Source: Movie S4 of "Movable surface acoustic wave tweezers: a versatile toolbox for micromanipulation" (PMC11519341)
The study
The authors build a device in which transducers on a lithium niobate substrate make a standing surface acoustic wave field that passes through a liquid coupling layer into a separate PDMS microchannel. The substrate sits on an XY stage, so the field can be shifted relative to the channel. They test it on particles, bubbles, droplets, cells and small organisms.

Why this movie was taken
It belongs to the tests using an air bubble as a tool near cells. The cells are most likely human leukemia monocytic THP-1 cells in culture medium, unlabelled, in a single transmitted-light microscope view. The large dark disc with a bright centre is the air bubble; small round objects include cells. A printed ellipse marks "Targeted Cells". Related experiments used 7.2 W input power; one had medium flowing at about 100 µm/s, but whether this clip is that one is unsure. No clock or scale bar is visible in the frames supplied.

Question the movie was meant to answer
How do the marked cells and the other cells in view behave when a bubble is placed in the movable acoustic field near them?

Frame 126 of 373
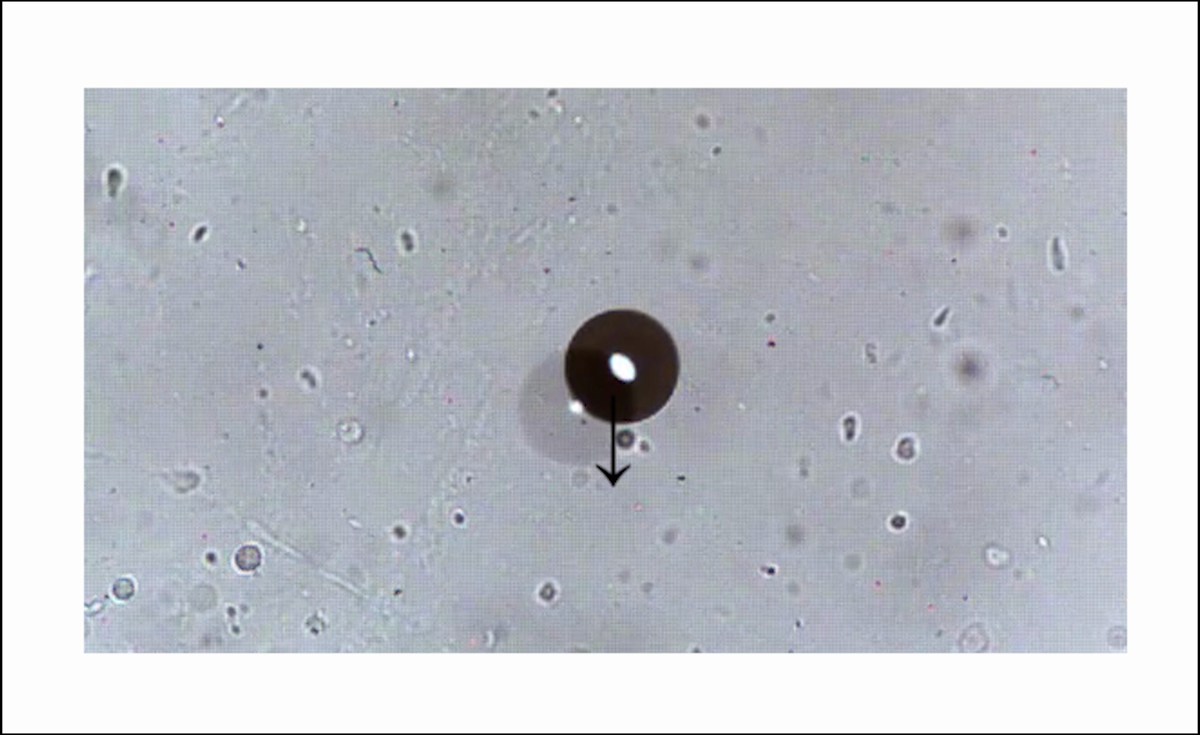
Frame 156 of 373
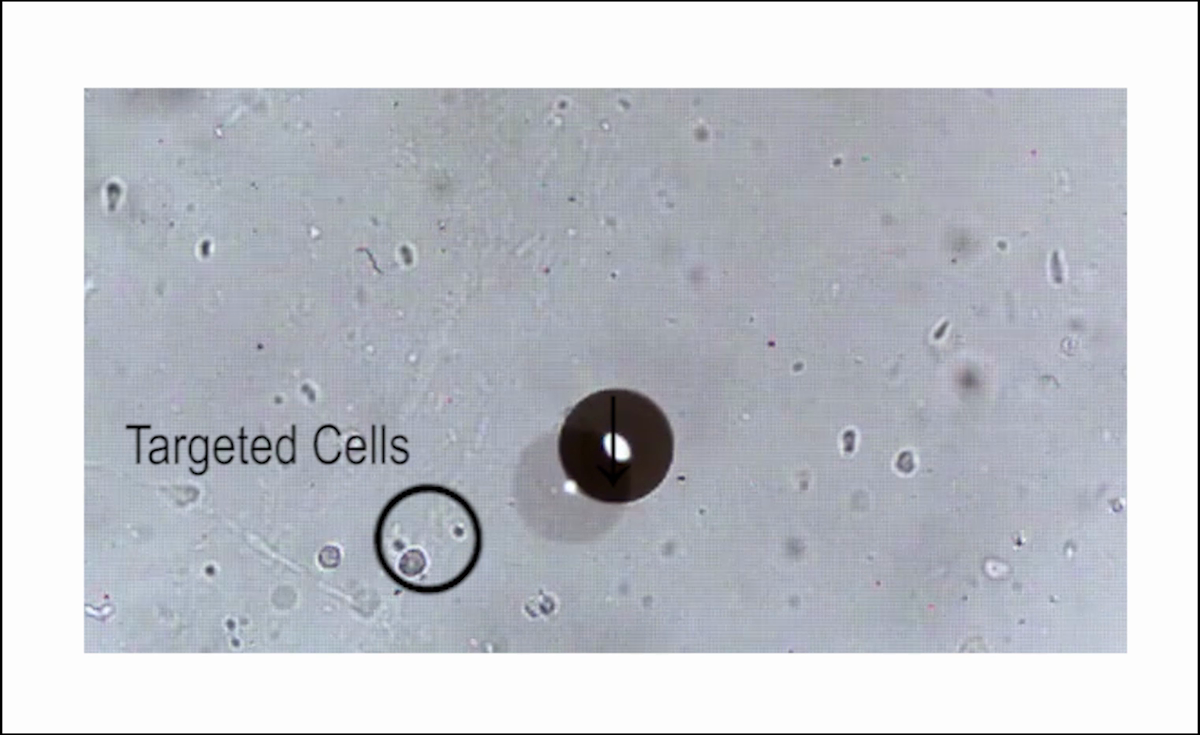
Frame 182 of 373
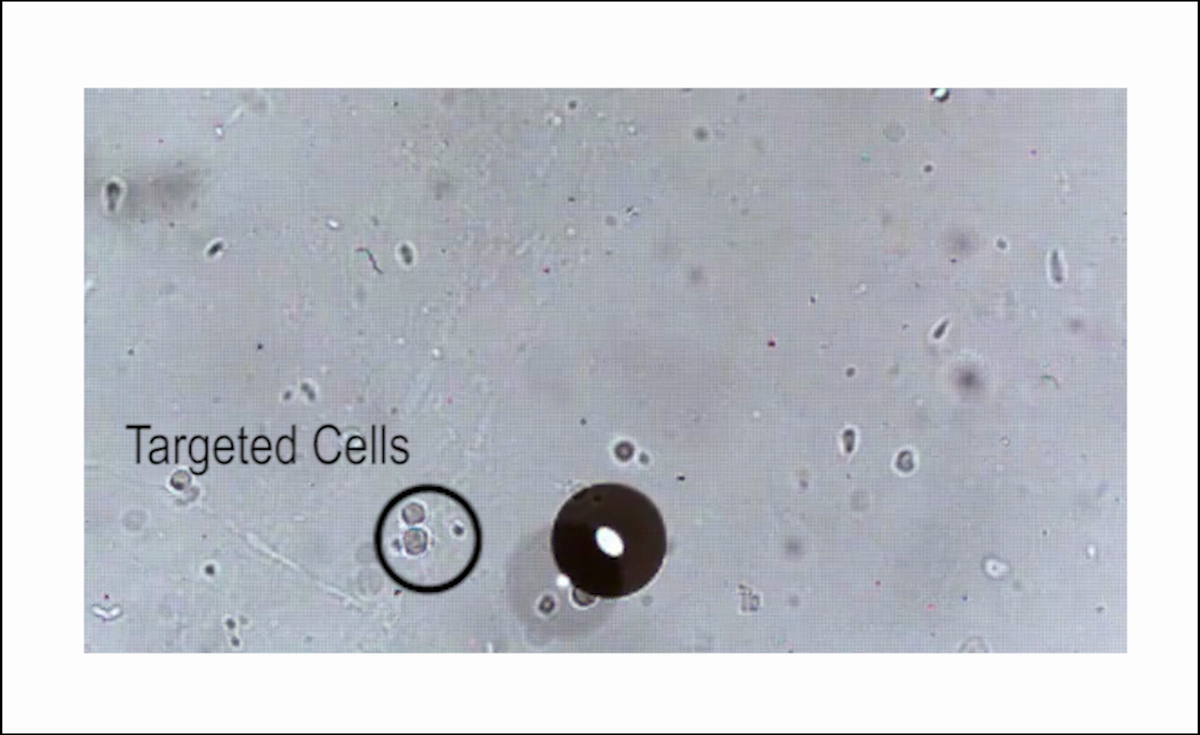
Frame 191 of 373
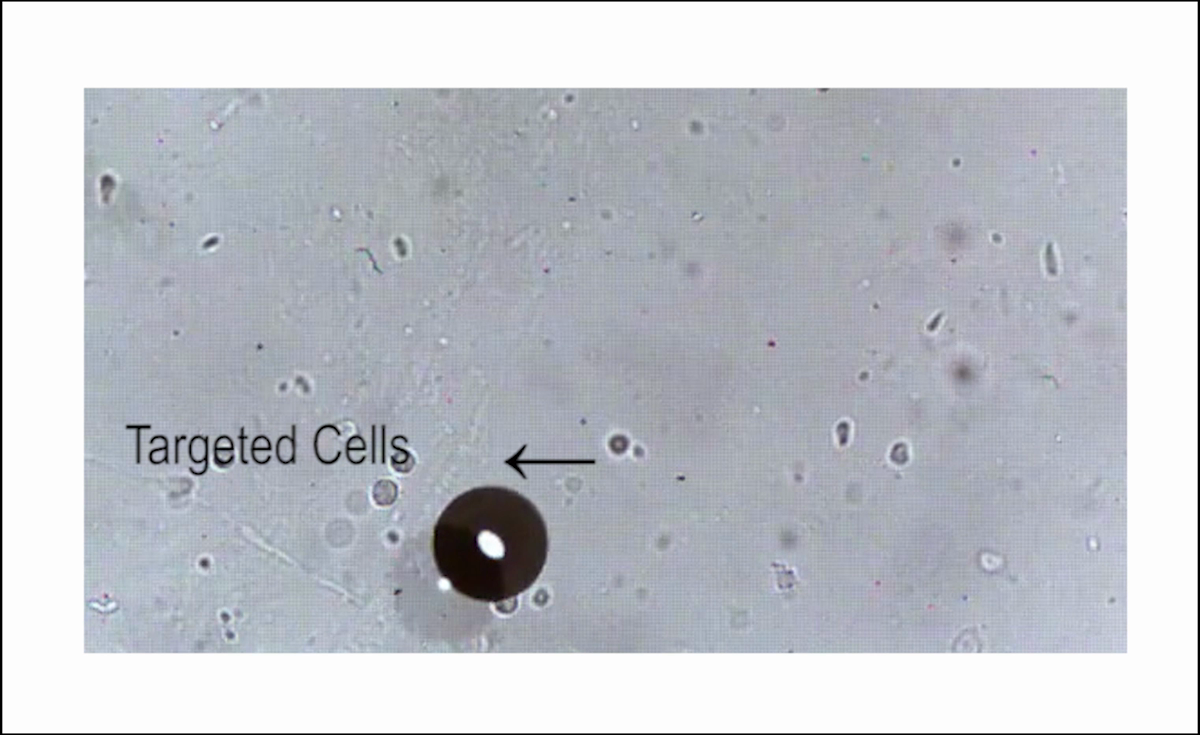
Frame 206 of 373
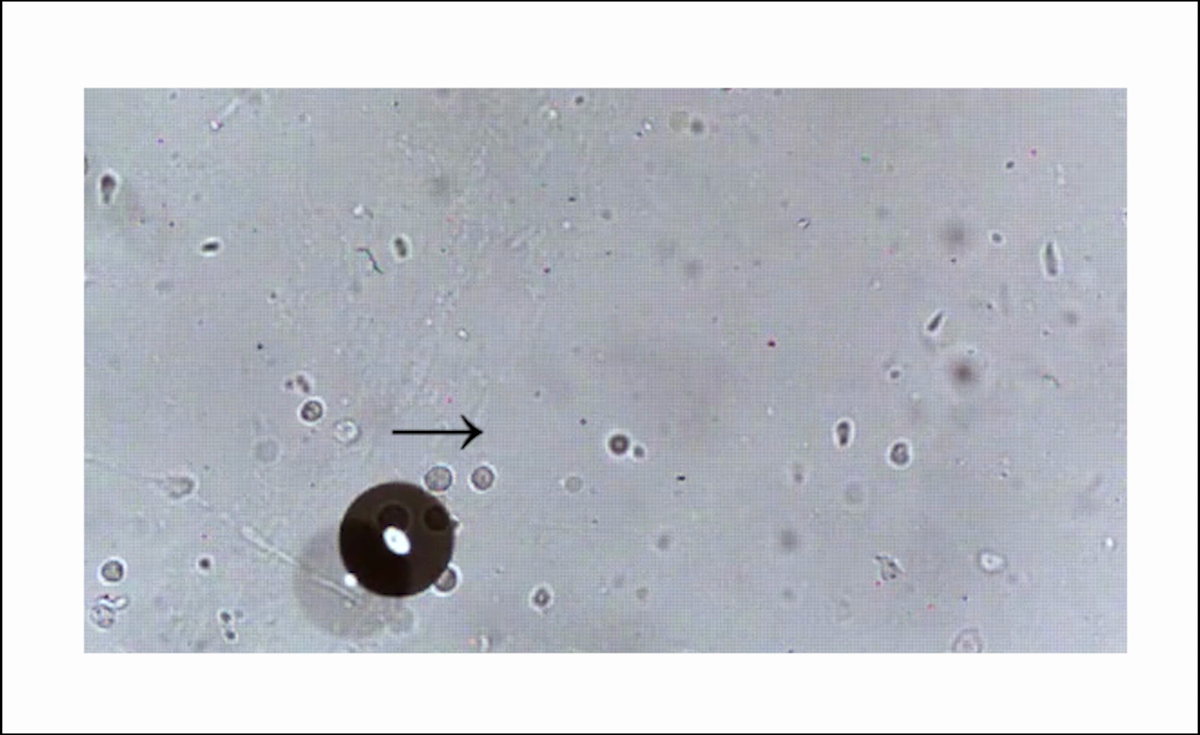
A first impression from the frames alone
Two free cells converge and swing around each other against the drift while the bubble is over a diameter away. Between 164 and 182 the leading cell turns back upstream, while the follower keeps advancing and curves across the channel until their outlines meet. From 174 to 184 the bubble is nearly still, so liquid displaced by its motion cannot be the whole cause. An irregular body nearer the bubble continues downstream, so the flow did not simply reverse. The notes favour a streaming vortex. The opposite motion of the two cells also fits attraction to a neighbouring site of the standing-wave field, or sound-induced attraction between cells. Those would be direct acoustic actions on cells rather than effects of the bubble. This reach contrasts with the short reach of retention.

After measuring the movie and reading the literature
Two drifting cells pair up beside a bubble
In one event, just as a bubble and probably its sound field were shifted, a drifting cell turned back against the flow, met the cell behind it, and the two lined up side-on to the bubble; this fits sound forces on cells that the authors already describe, but the cause was not tested.

Untested first. No movie opened has the same scene with the field off or the bubble absent, and the specks' heights are unknown. The cause is therefore inferred. The upstream turn was seen once: 1 of 45 moving tracks in the whole movie, with 18 other tracks passing within 200 px of the bubble centre without it.

What is seen. Two round cells drift toward a bubble. At frame 164 the leading cell stops and moves back upstream while the follower keeps coming and curves across the channel. Their separation falls from 82 to 28-29 px, contact, and the line joining them turns from 2 to 92 degrees relative to the flow. The leading cell's mirror image in the substrate reverses too, so the motion is real. The gap to the bubble stays at or above one bubble diameter.

What the first reader missed. The bubble is still only from 174. From 164 to 174 it moves about 70 px across the channel, and the turn begins in that move. A blurred feature enters at the same time, so I infer that the whole field moved. Nearly all of the approach happens then; only the last 39 degrees of swing happen beside a still bubble.

Streaming or direct force? Of 14 speck tracks near the pair, 8 go downstream, 5 hardly move and 1 goes upstream. So the leading cell's reversal is not shared by most of the nearby liquid. But 6 of the 8 downstream specks drift across the channel as the pair does. The crosswise part of the swing may be flow; only the stopping and reversal point to a direct force.

Is the bubble needed? A second pair goes from 48 px apart at a slant to 30 px apart across the flow as the bubble goes from 180 to 475 px away. Pairing and alignment do not need a nearby bubble. In S3, without flow, cells sit in arcs off the bubble, but at distances that do not match.

What is already said. The supplement describes arc-shaped nodes, cell lines side-on to the bubble and cells moving with the wells, plus a cell-cell force. Fig. 4e shows cluster fusion; Fig. 5e skips this moment. The Fig. S5 image could not be opened. PMC7074662 measures secondary attraction involving cells.

Verdict. A real single event, most likely (about 65%) an acoustic well carrying cells as the authors describe, with local streaming the main rival (about 22%). What remains new is one unremarked instance in flow.

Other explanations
1. Local streaming or flow round the bubble (about 22%). For: 6 of 8 downstream specks share the crosswise drift; 1 of 14 speck tracks goes upstream. Against: 8 of 14 go downstream while the leading cell goes upstream, the nearest 44 px from the pair midpoint. Supplement neglects radial bubble response at 18 MHz, but its model leaves streaming out, so that is not a test. Speck heights are unknown.
2. Liquid pushed by the moving bubble (about 8%). For: turn starts with the move. Against: holding and swing go on for 11 frames with the bubble still; bubble moves across, not upstream.
3. Cell-cell attraction alone (about 4%). For: final contact. Against: reversal begins at 82 px, nearly three cell widths, at the shift, and the pair is then held against the flow.
4. Sticking, camera jump or overlay (about 1%). Against: mirror image reverses; registration stable; cells leave later.

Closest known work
Nearest: PMC11519341 (source; opened, passages and Figs 4, 5). Same: bubble-shaped nodes, cell lines side-on to a bubble, cell-cell attraction, wells carrying cells. Left as new: one tracked instance, in flow, of a free cell reversing and pairing before contact with the bubble. PMC7074662 (opened, passages only): secondary acoustic attraction between cells and 20 um silica beads in a 2 MHz standing wave, with d^-4 and d^-2 terms; no bubble, no moved field. PMC6680761 and PMC5539529 (search openings only): secondary force between spheres; radiation force versus streaming in standing waves.

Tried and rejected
Template tracking under the printed circle failed; replaced by background-subtracted centroids. Matching the pair distance to the S3 arcs failed; scale bars and stated bubble sizes disagree for S3, so distances are in bubble diameters. Some a check tracks near the pair were mirror images or label edges; a check recounts with these masked. My earlier statement that specks near the pair simply continue downstream was too strong: a check shows 1 of 14 going upstream and most downstream ones sharing the pair's crosswise drift. A repeat of the reversal was looked for in all 373 frames and not found.

